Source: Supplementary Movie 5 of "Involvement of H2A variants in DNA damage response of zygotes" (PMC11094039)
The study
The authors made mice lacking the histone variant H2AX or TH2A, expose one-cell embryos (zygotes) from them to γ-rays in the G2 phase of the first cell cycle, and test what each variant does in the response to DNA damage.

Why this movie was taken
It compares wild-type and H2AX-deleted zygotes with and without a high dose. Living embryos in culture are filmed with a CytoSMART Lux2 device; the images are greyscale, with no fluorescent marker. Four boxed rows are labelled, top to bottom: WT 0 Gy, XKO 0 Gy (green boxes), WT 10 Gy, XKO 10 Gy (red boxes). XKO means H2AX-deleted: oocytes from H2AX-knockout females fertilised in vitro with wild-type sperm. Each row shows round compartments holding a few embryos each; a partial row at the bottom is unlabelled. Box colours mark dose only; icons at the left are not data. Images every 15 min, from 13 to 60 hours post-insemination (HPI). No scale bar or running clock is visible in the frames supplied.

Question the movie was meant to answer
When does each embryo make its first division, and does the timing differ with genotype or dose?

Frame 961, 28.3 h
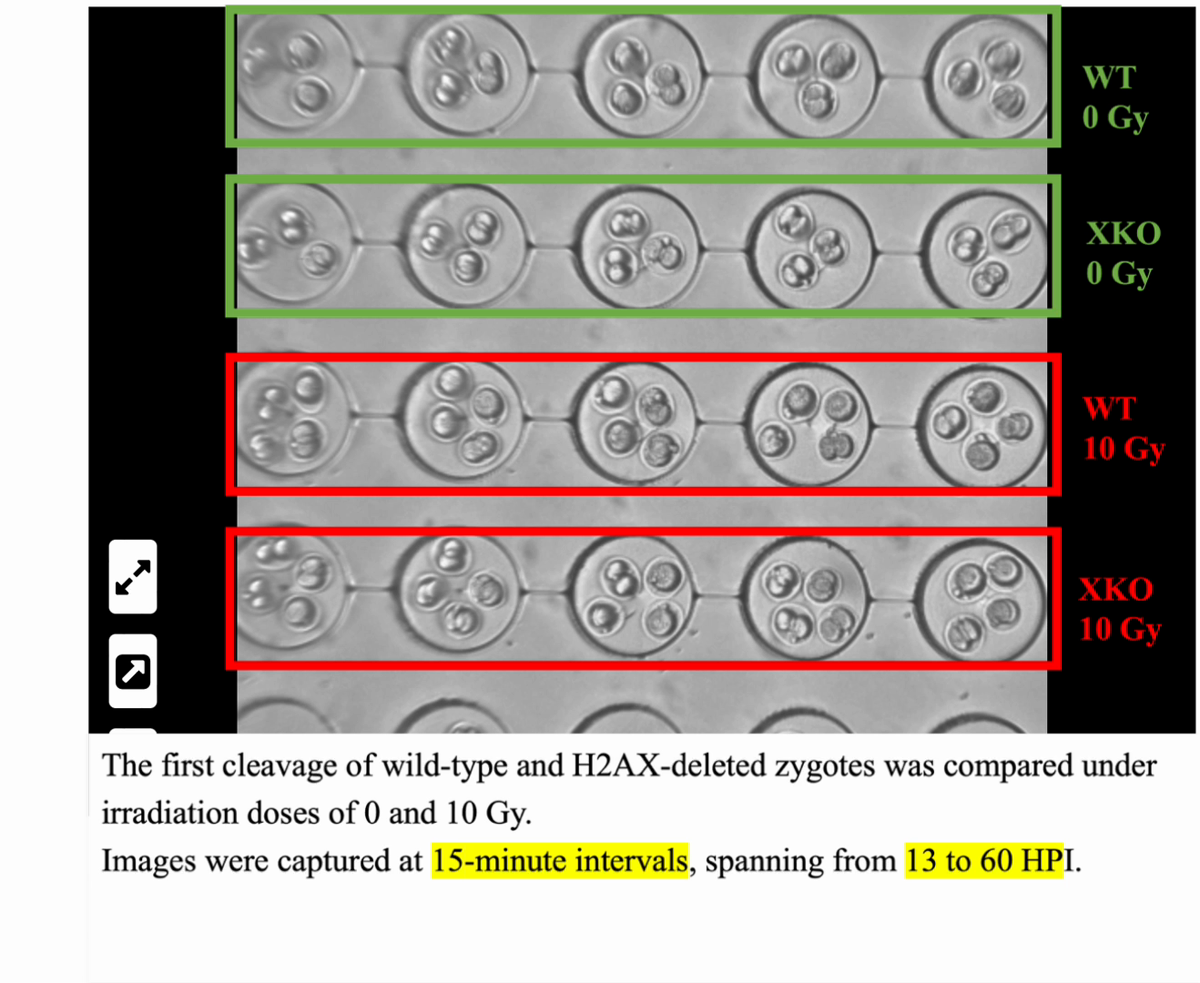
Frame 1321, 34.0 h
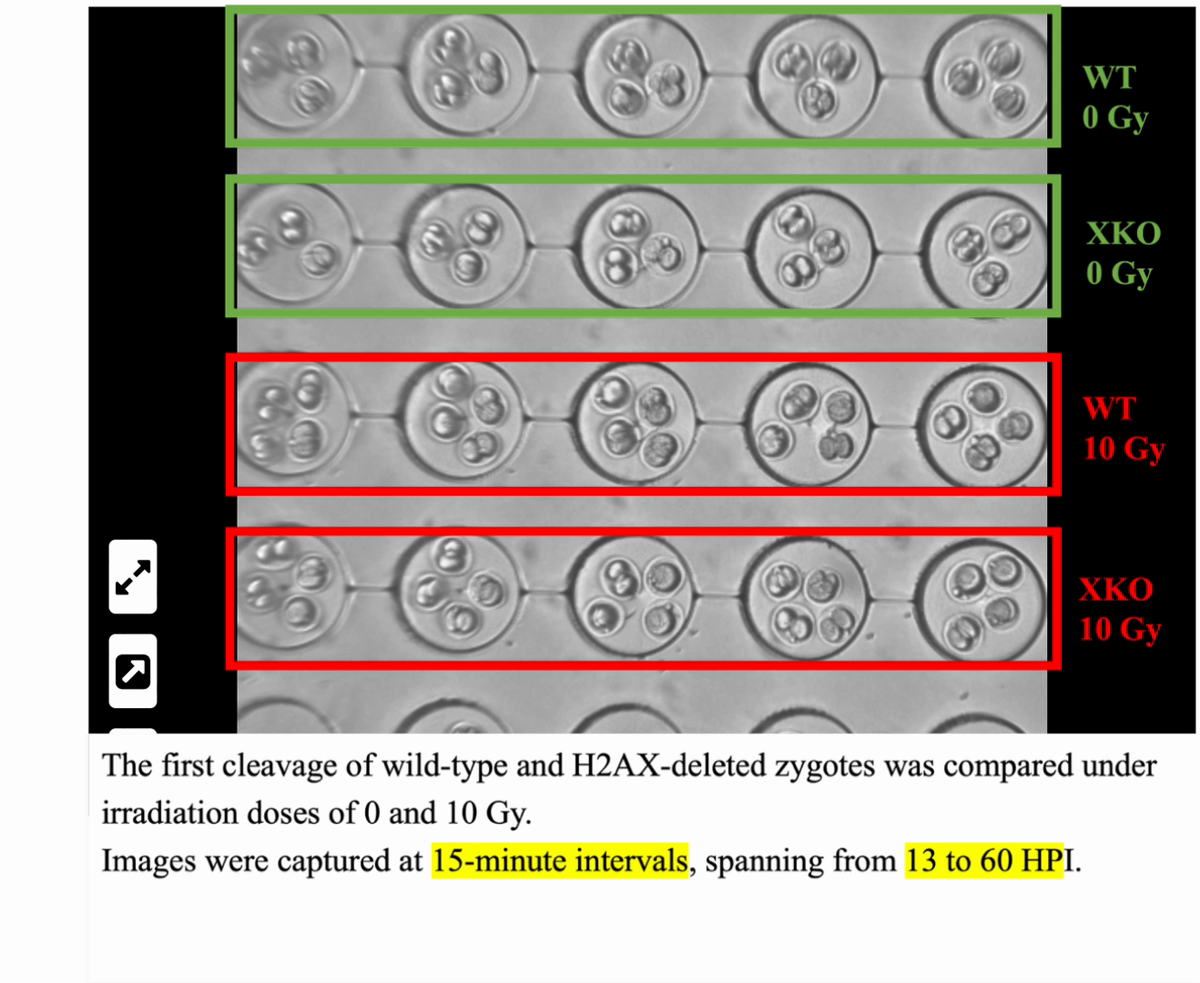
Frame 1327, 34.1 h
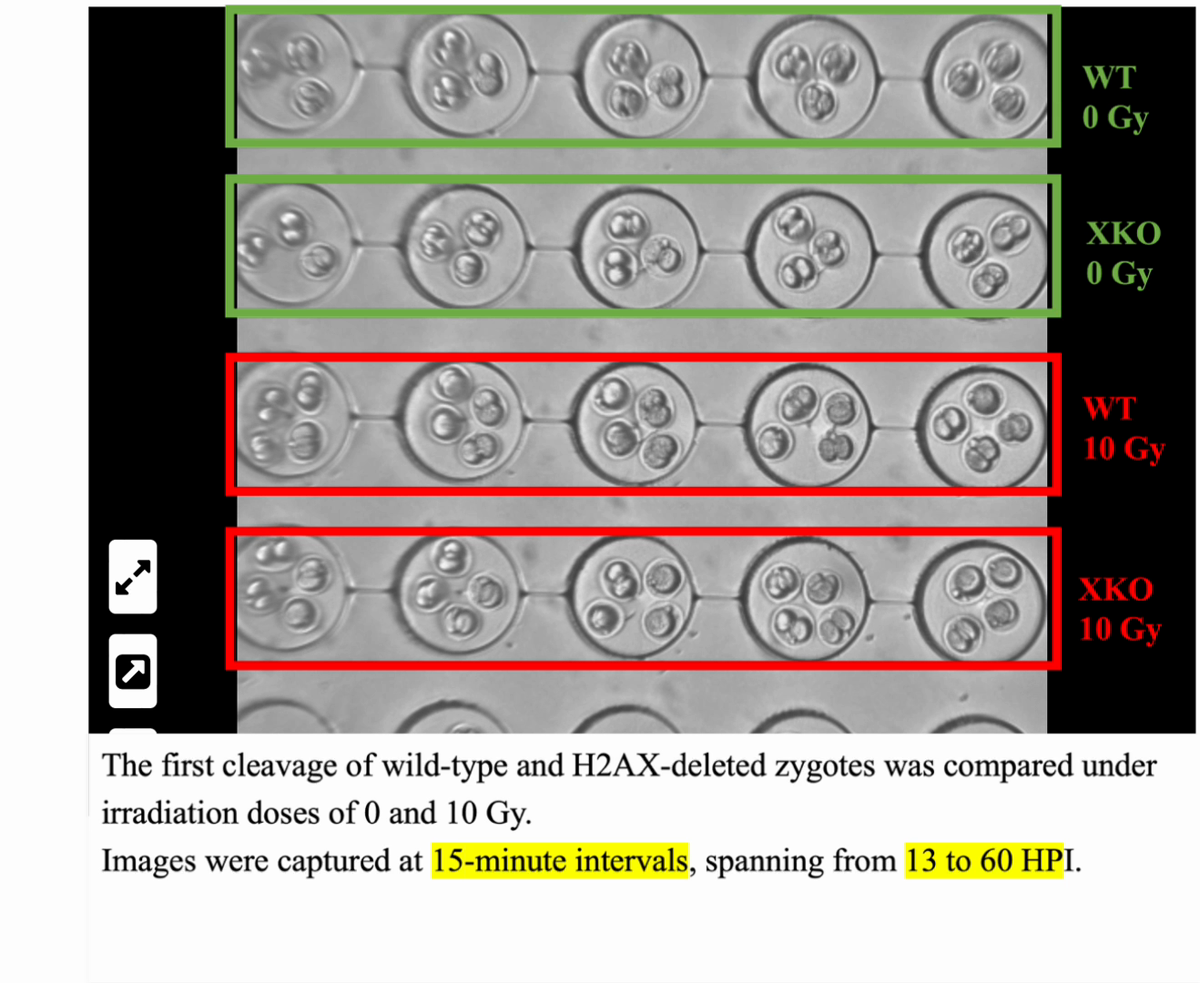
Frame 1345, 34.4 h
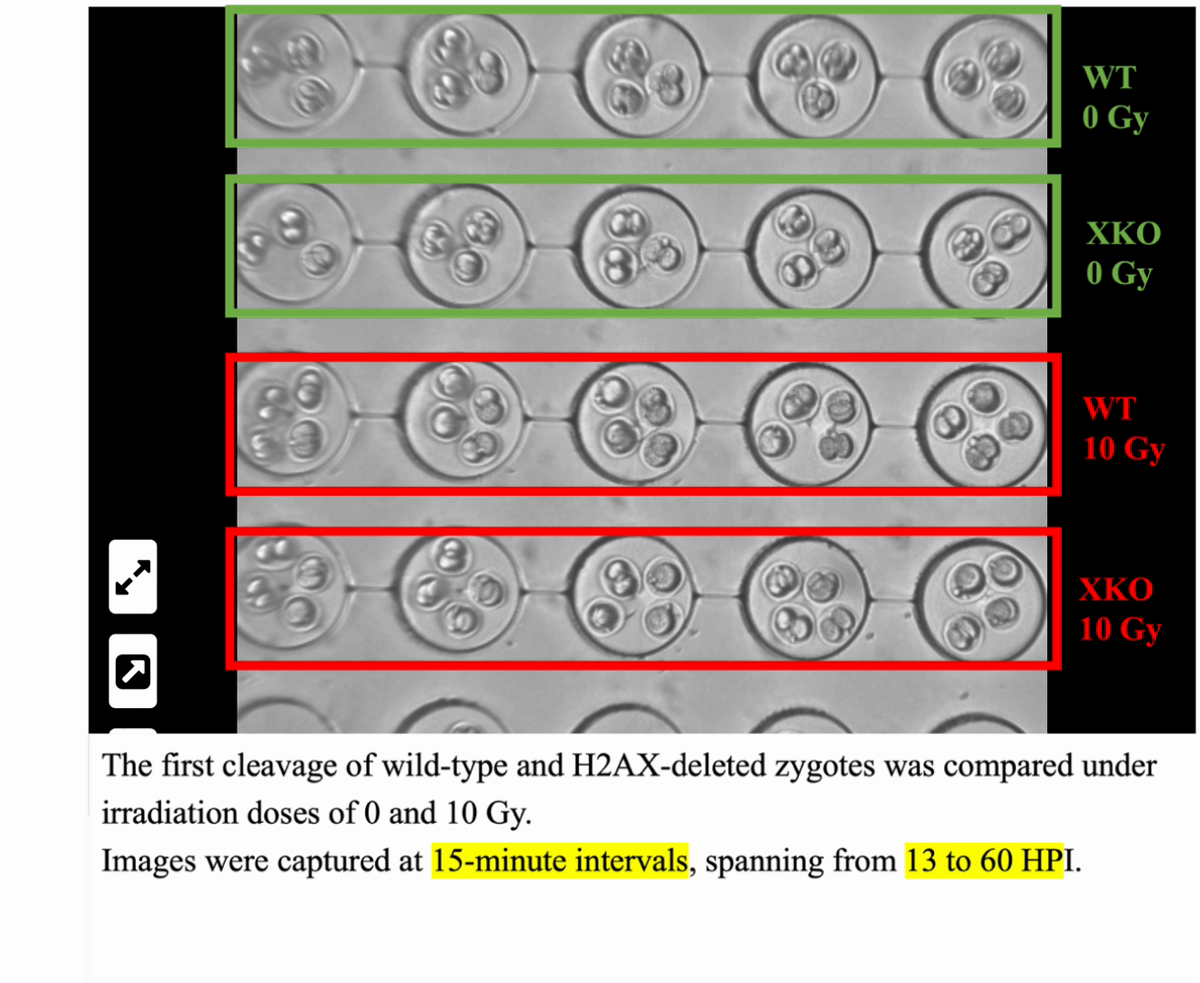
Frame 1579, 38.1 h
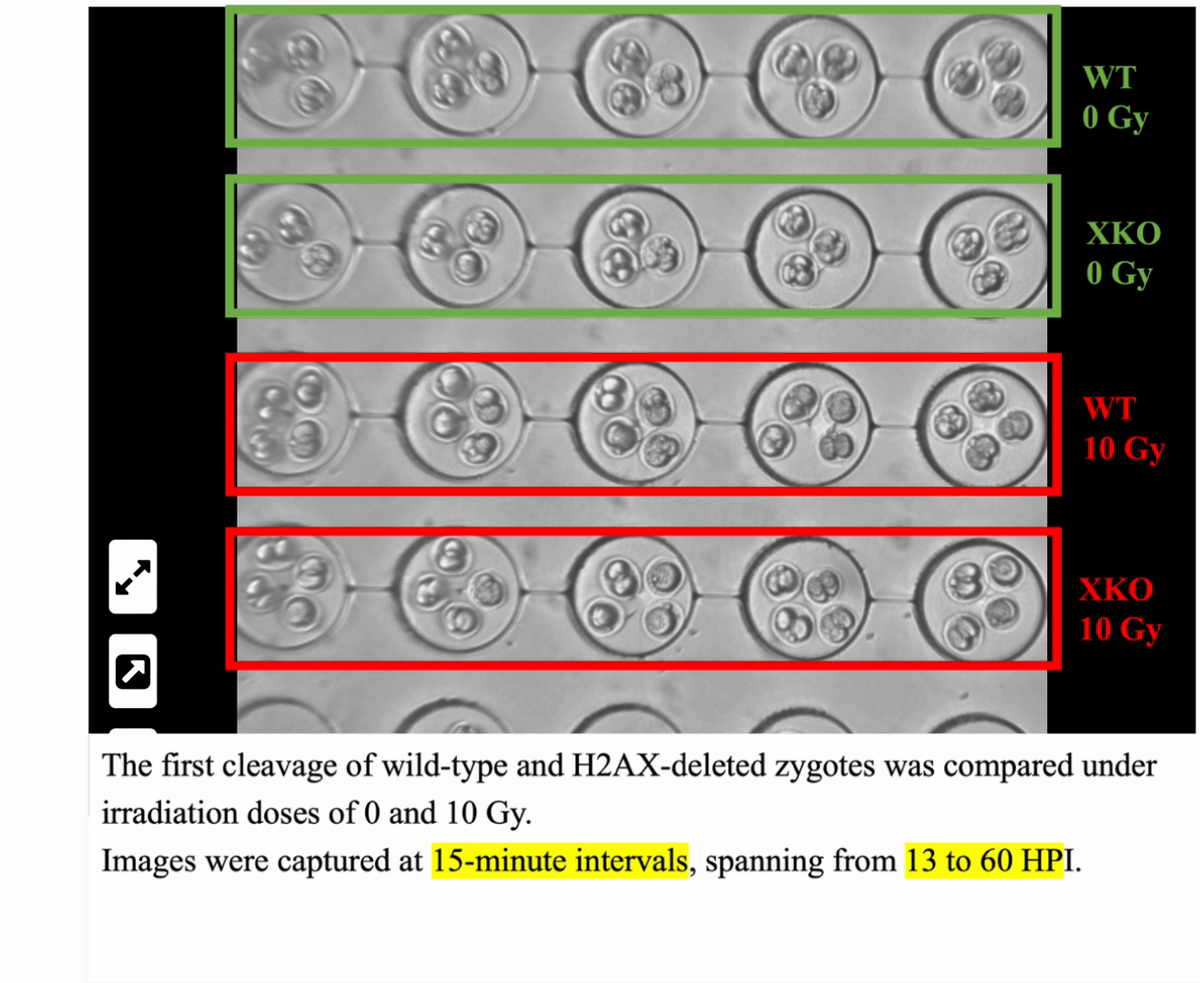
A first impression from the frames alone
Late release from G2 coincides with the control embryos' second mitosis, as if arrested zygotes skipped one beat of an embryo-wide clock. Seen: no irradiated zygote makes a first cleavage from about 22.5 to 29.5 h. Late first cleavages then occur at about 30-35.5 h in WT, while WT controls make their second cleavage from about 31 h. XKO late first cleavages begin near 37 h, and XKO controls also make the second cleavage later than WT (about 3 against 10 of 15 at 34.0 h, last ones after 38 h). Embryos that had lobed and rounded up at 17-19 h become multilobed at 35-40 h, in the same window. If release only reflected slow repair, a long silent gap followed by release near the siblings' next mitosis would not be expected. Established: anucleate mouse egg fragments show autonomous cyclic cortical activity, and one-cell embryos blocked in DNA replication can start transcription near the normal two-cell time. Inference: a cytoplasmic oscillator or a timed genome-activation programme may open periodic windows for CDK1 activation, and damaged zygotes that miss the first window wait for the next. Coincidence of broad windows is the main alternative, and the XKO match is looser: most XKO controls divided before the 37-42 h releases, and one XKO release came at 49.5 h.

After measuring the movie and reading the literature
Irradiated zygotes divide in two separate waves
Heavily irradiated mouse zygotes make their first division either within about ten hours or only about a day after irradiation, with almost none between, but the late wave matches the second division of unirradiated embryos clearly in only one of the five groups examined.

The decisive tests of a clock (shifting the irradiation time, a CDK1 sensor) cannot be run on these movies, and the timing test that can be run came out mostly against it.

What is seen: after 10 Gy, some mouse zygotes cleave at 16-22 h, then almost none for seven hours, then most of the rest. Among 114 irradiated embryos viewed in three movies I found no clear first cleavage between 22.5 and 29.5 h, and two ambiguous, gradual ones in Movie 1. Of 13 late releasers traced in the main movie, 12 showed no shape change when the early group divided; the other divided at about 49 h, beyond the trace. The source paper plots this two-wave curve in Figs 1A and 3B, and Fig. 2 agrees, though the text I read does not discuss it.

The first reader proposed that late zygotes wait for the controls' second mitosis. In main-movie WT, 7 of 8 fall within the control range and the medians agree. Elsewhere the count is 2 of 5 in XKO, 3 of 18 and 1 of 10 in WT of Movies 1 and 6, with median lags of 4.5, 2.3 and 4.0 h. TKO is undecided: 6 of 11 inside, lag 1.7 h, p=0.26. In all, 19 of 52 match.

Irradiated embryos that cleaved early also miss the supposed window: 2 of 24 make their second division in the control range. Later first cleavages go with later second ones (within-group slope 1.11, p=0.003), though this is significant alone only in Movie 1 and could include damage carried forward.

Six embryos furrowed near 18 h, rounded up, and divided or became multilobed a median of 18.8 h later. Failed cytokinesis followed by a second mitosis is the ordinary reading; without a DNA marker it is inferred.

My explanation is two checkpoint outcomes, a short delay or a variable arrest of about a day. This is inferred, and it does not explain why clear release is absent before 30 h or why WT late release differs between movies. A permissive timer, such as one linked to genome activation, remains possible and untested. Scoring was unblinded, by one reader, at 0.5-0.75 h steps.

The nearest opened papers outside the source (PMC3769350, PMC7505953) concern milder oxidative damage. What is left beyond the source paper is a mostly negative timing comparison and the six furrow-then-round embryos, which is of modest interest.

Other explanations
1. Embryo-wide clock reopening a CDK1 window (about 8%). For: empty gap; main WT 7 of 8 and TKO 6 of 11 inside the control range. Against: XKO 2 of 5, Movie 1 3 of 18, Movie 6 WT 1 of 10; early cleavers 2 of 24. A clock with a 2-4 h lag after damage is not excluded.
2. Permissive timer without periodic gating, such as genome activation (about 15%). For: no clear release before about 30 h in any movie (0 of 114). Against: nothing measured; pooled XKO late wave starts later (about 34 h). Not testable here.
3. Failed first cytokinesis followed by a second mitosis: likely for the 6 embryos that visibly lobed near 18 h (inferred). As the main cause of the late wave, unlikely (about 5%): 12 of 13 traced late releasers show no shape change above 2.3 times background at 16-23 h, while the 3 traced failed embryos reach 3.4-5.4. Mitotic slippage without shape change cannot be excluded; tracing was done in the main movie only.
4. Imaging or splicing artefact: rejected (about 2%).

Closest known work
PMC11094039 (source, opened): the nearest; same gap and late wave in pooled curves. Left over: the comparison with control second cleavage, which comes out mostly negative, and six furrow-then-round embryos.
PMC3769350 (opened passages): peroxide-treated sperm delay the end of zygotic M phase by about 2.5 h (22.5 against 20.0 hpi); no two waves in the passages read.
PMC7505953 (opened passages): oxidative stress gives zygotic G2 arrest; cites Yukawa et al. 2007 (10 Gy at 12 hpi) for a limited G2 checkpoint; no two waves in passages read.
PMC3576397, PMC12800424, PMC7608951: search abstracts only.
From memory, not found: 1980s work by Grinfeld, Jacquet and colleagues on X-irradiated zygotes blocked in G2, recalled as reporting late first cleavage near the controls' second. Unverified lead.

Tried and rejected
Row activity traces as the main measure: good for the gap, but they mix first and second cleavages and are broken by stage jumps. Hidden mitosis as a general cause: 12 of 13 traced embryos negative. Sensitivity checks: adding two ambiguous main WT embryos, dropping the 49 h XKO embryo, adding unviewed edge wells; main conclusions hold, TKO weakens from p=0.09 to 0.26. My earlier statement that the gap was free of exceptions in the other movies was too strong: 2 ambiguous embryos in Movie 1.

